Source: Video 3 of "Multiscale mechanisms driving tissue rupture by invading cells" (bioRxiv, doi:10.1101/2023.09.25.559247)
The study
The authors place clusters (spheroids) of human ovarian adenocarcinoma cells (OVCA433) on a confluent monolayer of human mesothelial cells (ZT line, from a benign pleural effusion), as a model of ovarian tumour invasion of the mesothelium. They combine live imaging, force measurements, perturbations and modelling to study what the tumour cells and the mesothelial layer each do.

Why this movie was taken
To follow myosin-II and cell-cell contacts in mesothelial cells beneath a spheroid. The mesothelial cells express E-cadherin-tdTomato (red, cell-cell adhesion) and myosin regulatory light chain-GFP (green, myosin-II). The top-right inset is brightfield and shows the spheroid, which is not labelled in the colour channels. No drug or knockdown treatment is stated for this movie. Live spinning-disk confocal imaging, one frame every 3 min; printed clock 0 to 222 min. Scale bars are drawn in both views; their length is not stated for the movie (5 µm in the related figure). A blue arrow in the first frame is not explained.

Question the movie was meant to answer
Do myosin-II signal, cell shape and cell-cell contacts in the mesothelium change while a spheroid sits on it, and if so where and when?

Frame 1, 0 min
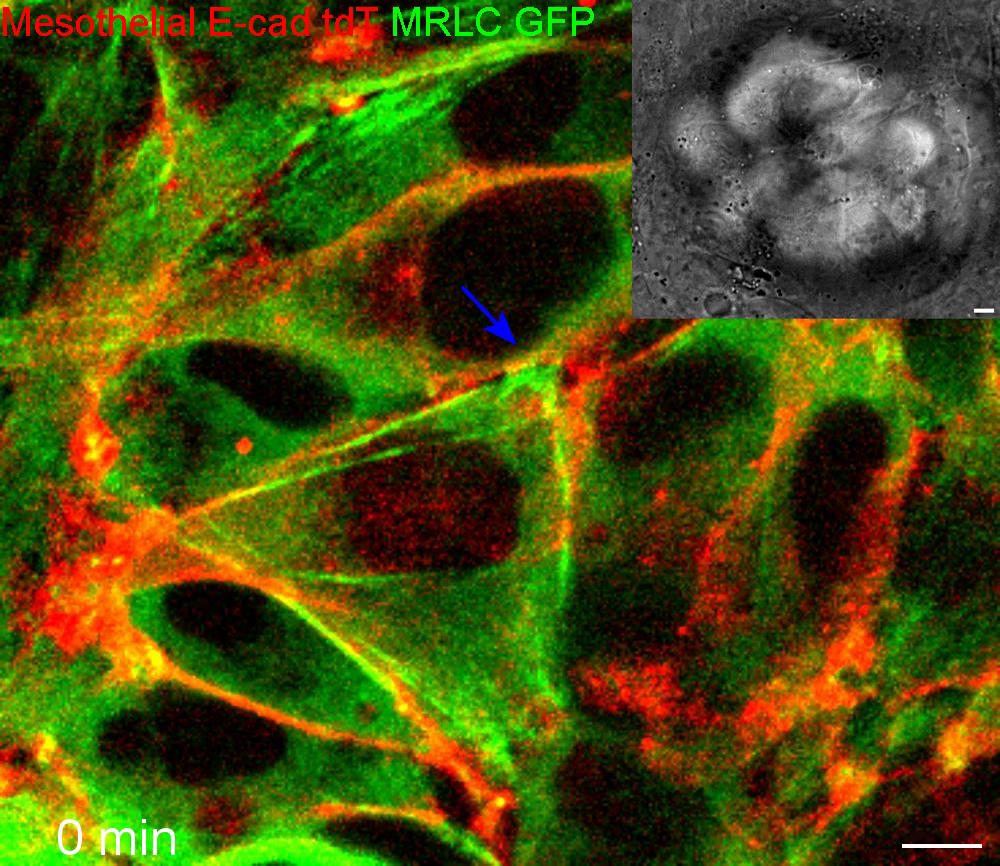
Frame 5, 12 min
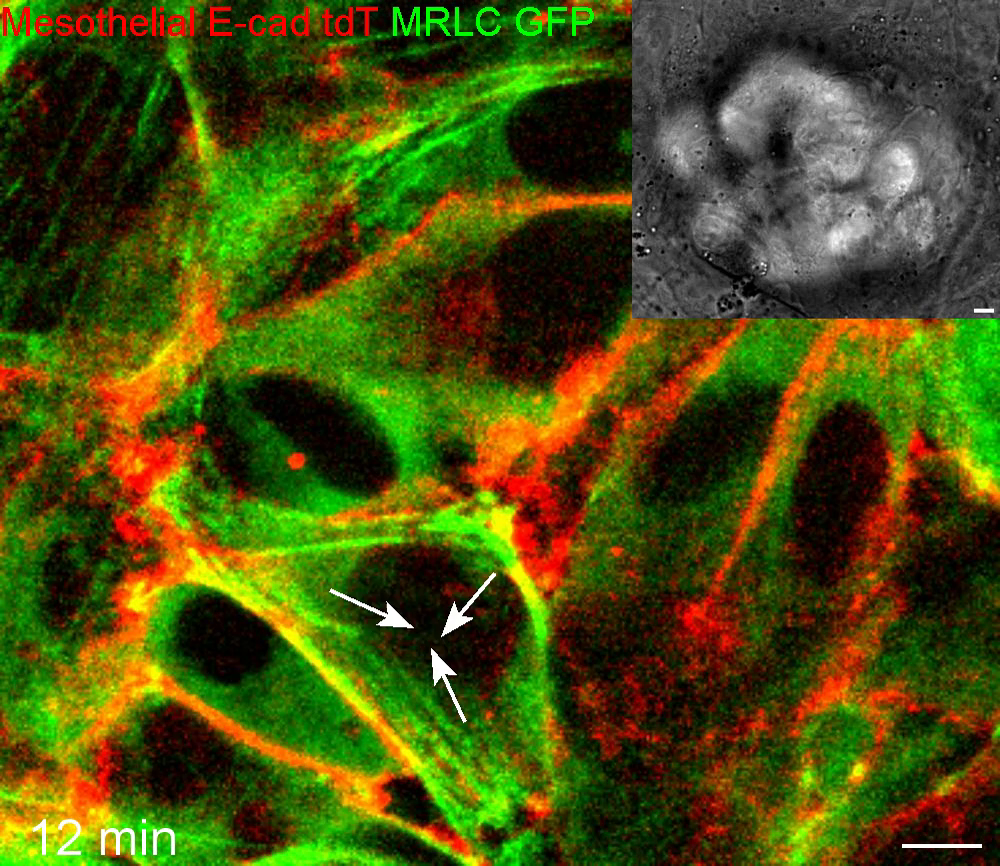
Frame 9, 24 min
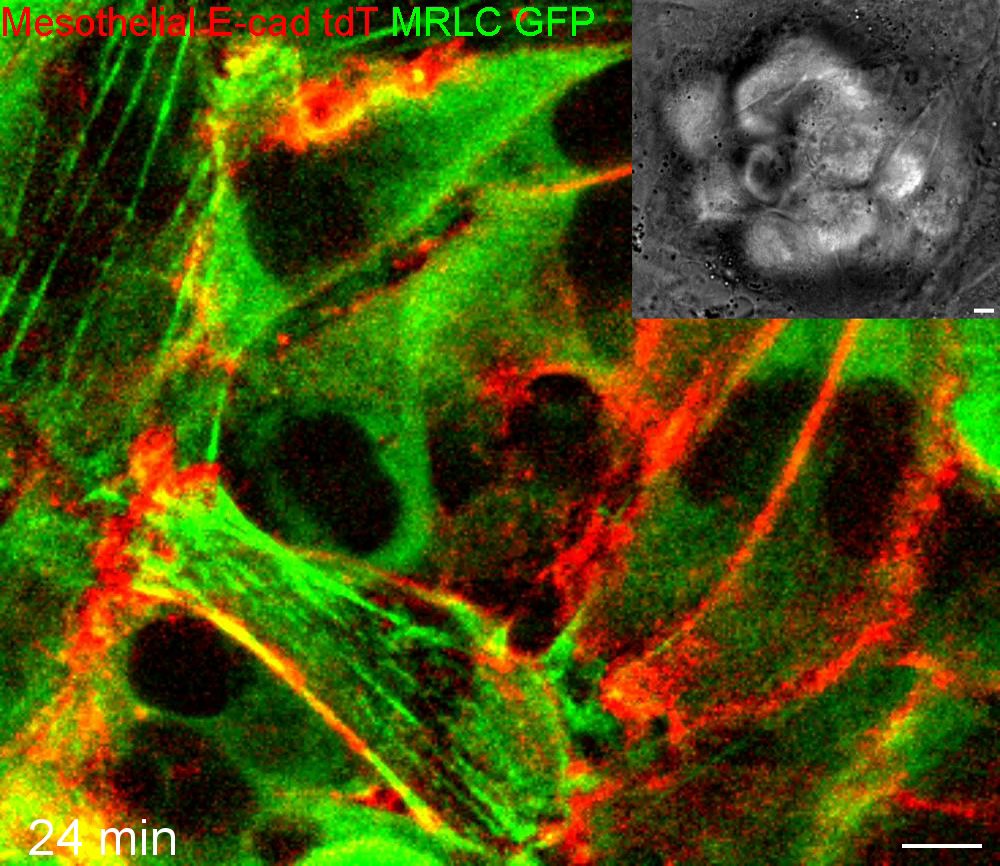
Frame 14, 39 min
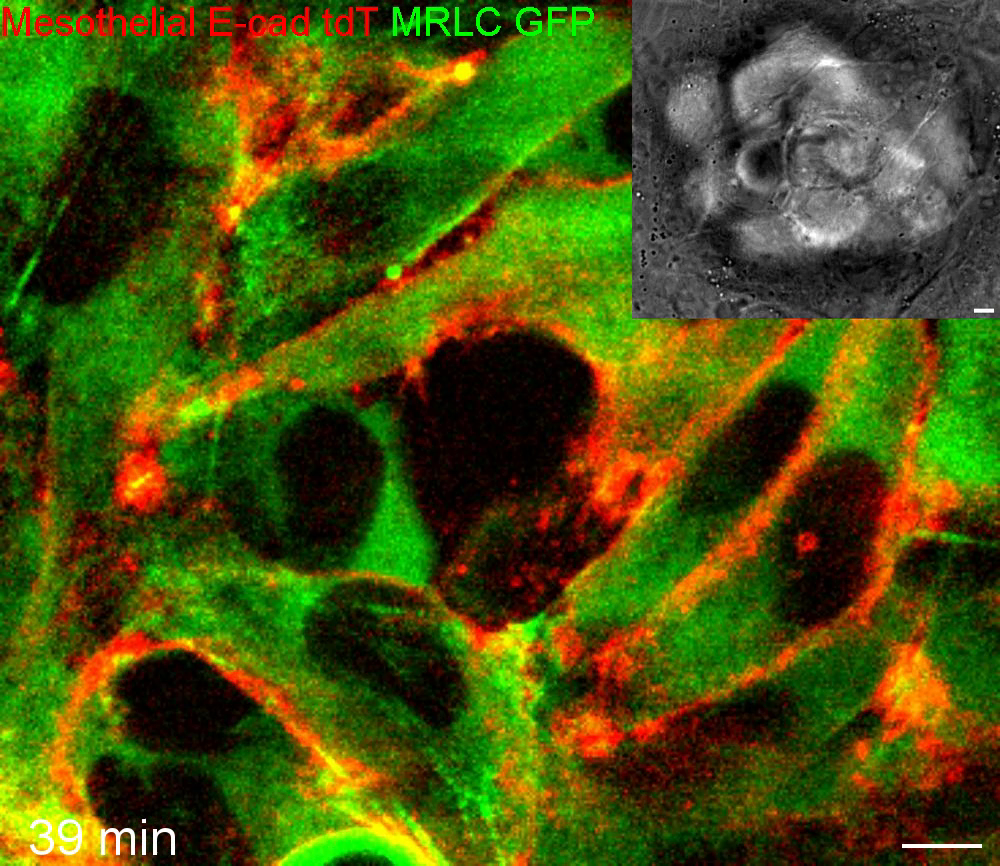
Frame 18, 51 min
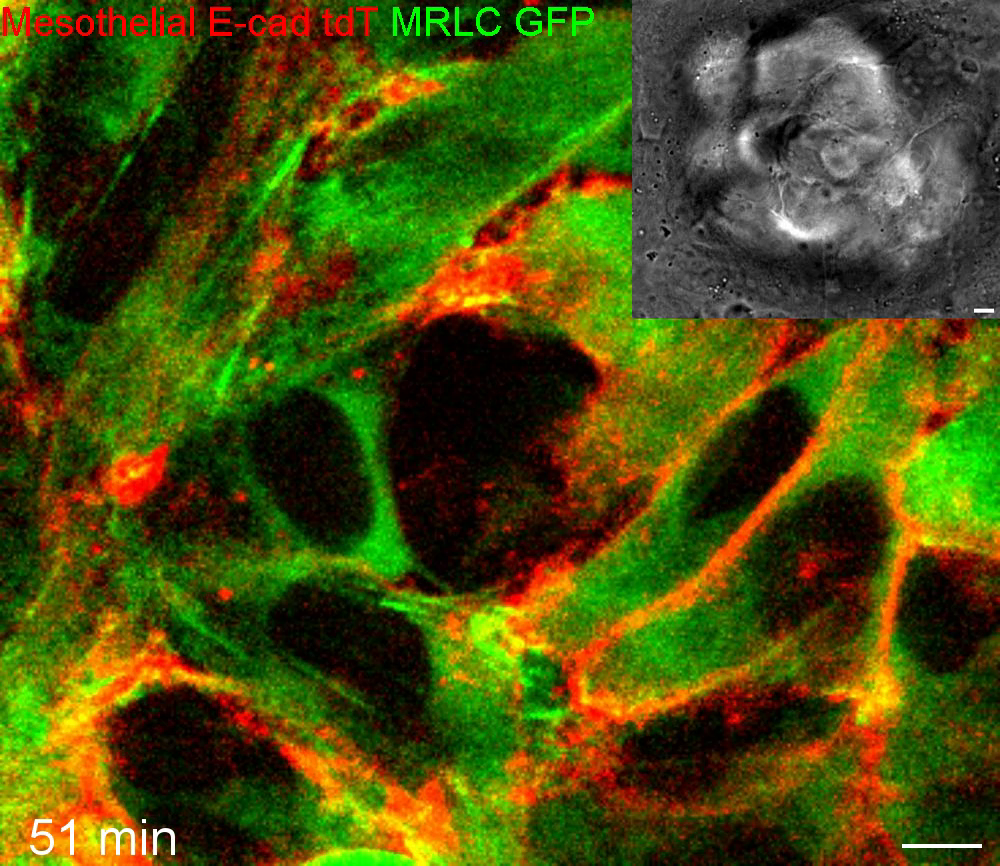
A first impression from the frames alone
The lasting opening starts inside a thin, delayed membrane zone, while the pocket at the collapsed corner reseals. Seen: the corner collapses by 12 min, but the lasting opening comes from a separate upper pocket first seen at 21 min, which grows fast only after 30 min. The pocket at the retracted corner appears by 18 min and fills back in by about 30 min. The growing pocket is rounded and sits within label-poor, strand-filled material. Inference: contraction may not tear the contact directly. It may leave a stretched, thin lamella that later opens like a nucleating hole, possibly through one cell rather than along a junction. That would make the rate-limiting step thinning and hole nucleation rather than peak myosin.

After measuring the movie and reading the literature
Tissue gap opens by merging voids
In the one event filmed, a contracting lining cell beneath the tumour cluster left a thin patch rich in adhesion protein, where several small dark voids grew and merged into the lasting gap, while the void at the contracted cell's tip disappeared from its place.

What cannot be shown comes first. One event was measured, in one focal plane, with all cells in the same colours. Whether the gap opens between cells or through one cell, and what causes it, is untested. That needs a two-colour mosaic layer imaged in 3D every 10-20 s.

What is seen: a mesothelial cell beneath the spheroid contracts, and its upper corner has let go by 12-15 min. It leaves a dim zone crossed by E-cadherin-bright strands, not at once a hole. The first reader's main point holds in this event: the lasting gap comes later, and mainly from elsewhere than the void at the corner tip.

Measurement changes three details. The gap has three upper voids as parents; the left one is traceable from 15-18 min, and they are one opening at 33 min, or 3 min later at a stricter threshold. There is no silent wait: dark area climbs from 312 px at 15 min to 6239 px at 30 min, then jumps to 14325 px at 33 min; later growth is uneven. The tip void empties from 1235 px at 27 min to 8 px at 36 min, but dark area shifts upward at 30 min and returns nearby by 39 min, so resealing cannot be told from displacement. Controls are clean from 15 to 39 min but not later, and nuclei look equally dark.

The transcellular reading is disfavoured, not excluded. The upper void opens along a margin that was already E-cadherin-bright, and this margin retreats about 2-4 µm at 6 of 6 positions if the bar is 5 µm. A widening hole would also move its edge.

The source paper supplies most of the explanation. It describes E-cadherin bridges and microvoids before rupture, and its side views of another spheroid show cells parting apically first, with a thin basal layer left at 12-24 min. Fig 2a shows this same event, its 21 min ring around the strand-filled zone. Fig 2d places contact rupture at about 14 min, though it is not stated to trace this cell. 'Rupture' there would mean contact detachment, some 20 min before the merged gap. Void-by-void timing was not found in what was read.

By eye, 2 of 3 other movies opened show voids growing between strands, and 1 of 3 shows one shrinking beside a persisting one; none was measured. Contraction gaps refilled by lamellipodia are known in thrombin-treated endothelium, and transcellular tunnels in thinned cells with RhoA inhibited.

The result is a modest refinement of reported crazing.

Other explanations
Transcellular hole in a stretched lamella (the first reader's inference; about 14%). FOR: rounded sharp cap, dim sheet on its inner side, thin strand below it at 21 min; a growing hole would also push its edge back. AGAINST: it opens along a pre-existing E-cadherin-bright margin, several voids form along zone borders, and no void is shown inside one cell. Not tested decisively.

Focal shift, or spheroid material pressing into the plane (about 11% as the whole explanation; a contribution is likely). FOR: single plane; green sharpness falls from about 12 to 7-8 between 21 and 42 min; brightfield changes overhead. AGAINST: no step elsewhere at 33 min; the gap persists to 222 min.

A nucleus mistaken for the void (about 3%). FOR: equal darkness. AGAINST: the cap appears beside the fading upper nucleus and grows into the gap.

Neighbour protrusion into the vacated area, later withdrawn (about 2% alone; may be part of the leading account).

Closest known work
Nearest: the source preprint 10.1101/2023.09.25.559247 (passages and figures opened). Same: event, microvoids, bridges, apical-to-basal order. Left as new: only the void-by-void timing in one event and the tip void's disappearance.

PMC4320108 (passages read): in thrombin-treated HUVEC, cortical fibres recoil, a gap opens at a three-cell junction, and lamellipodia fill it. Same: contraction-linked corner gap that reseals. Differs: endothelium, thrombin, no second lasting gap reported in the passages read.

PMC10959525 (passages read): transcellular tunnels nucleate where thinning brings apical and basal membranes together. Same: thinning then nucleation. Differs: favoured when RhoA contractility is inhibited.

Not opened, title and opening only: PMC5490010 (actomyosin cable around transcellular tunnels), PMC12110144 (spheroid mesothelial clearance), PMC5241865 (contractility at tricellular contacts).

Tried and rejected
Darkness alone as proof of opening: rejected, nuclei pass too. Lower boxes that changed at frame 12: replaced by fixed boxes. 'Plateau' after 33 min: withdrawn, since the gap outgrows the box and component area keeps changing. A scale check from the triangle's area: withdrawn, it was estimated by eye. Profiles through the void: noisy, supportive only. Brightfield could not show a spheroid cell entering the void. Video 1 close-up not decisive. Checks failed on a missing module.

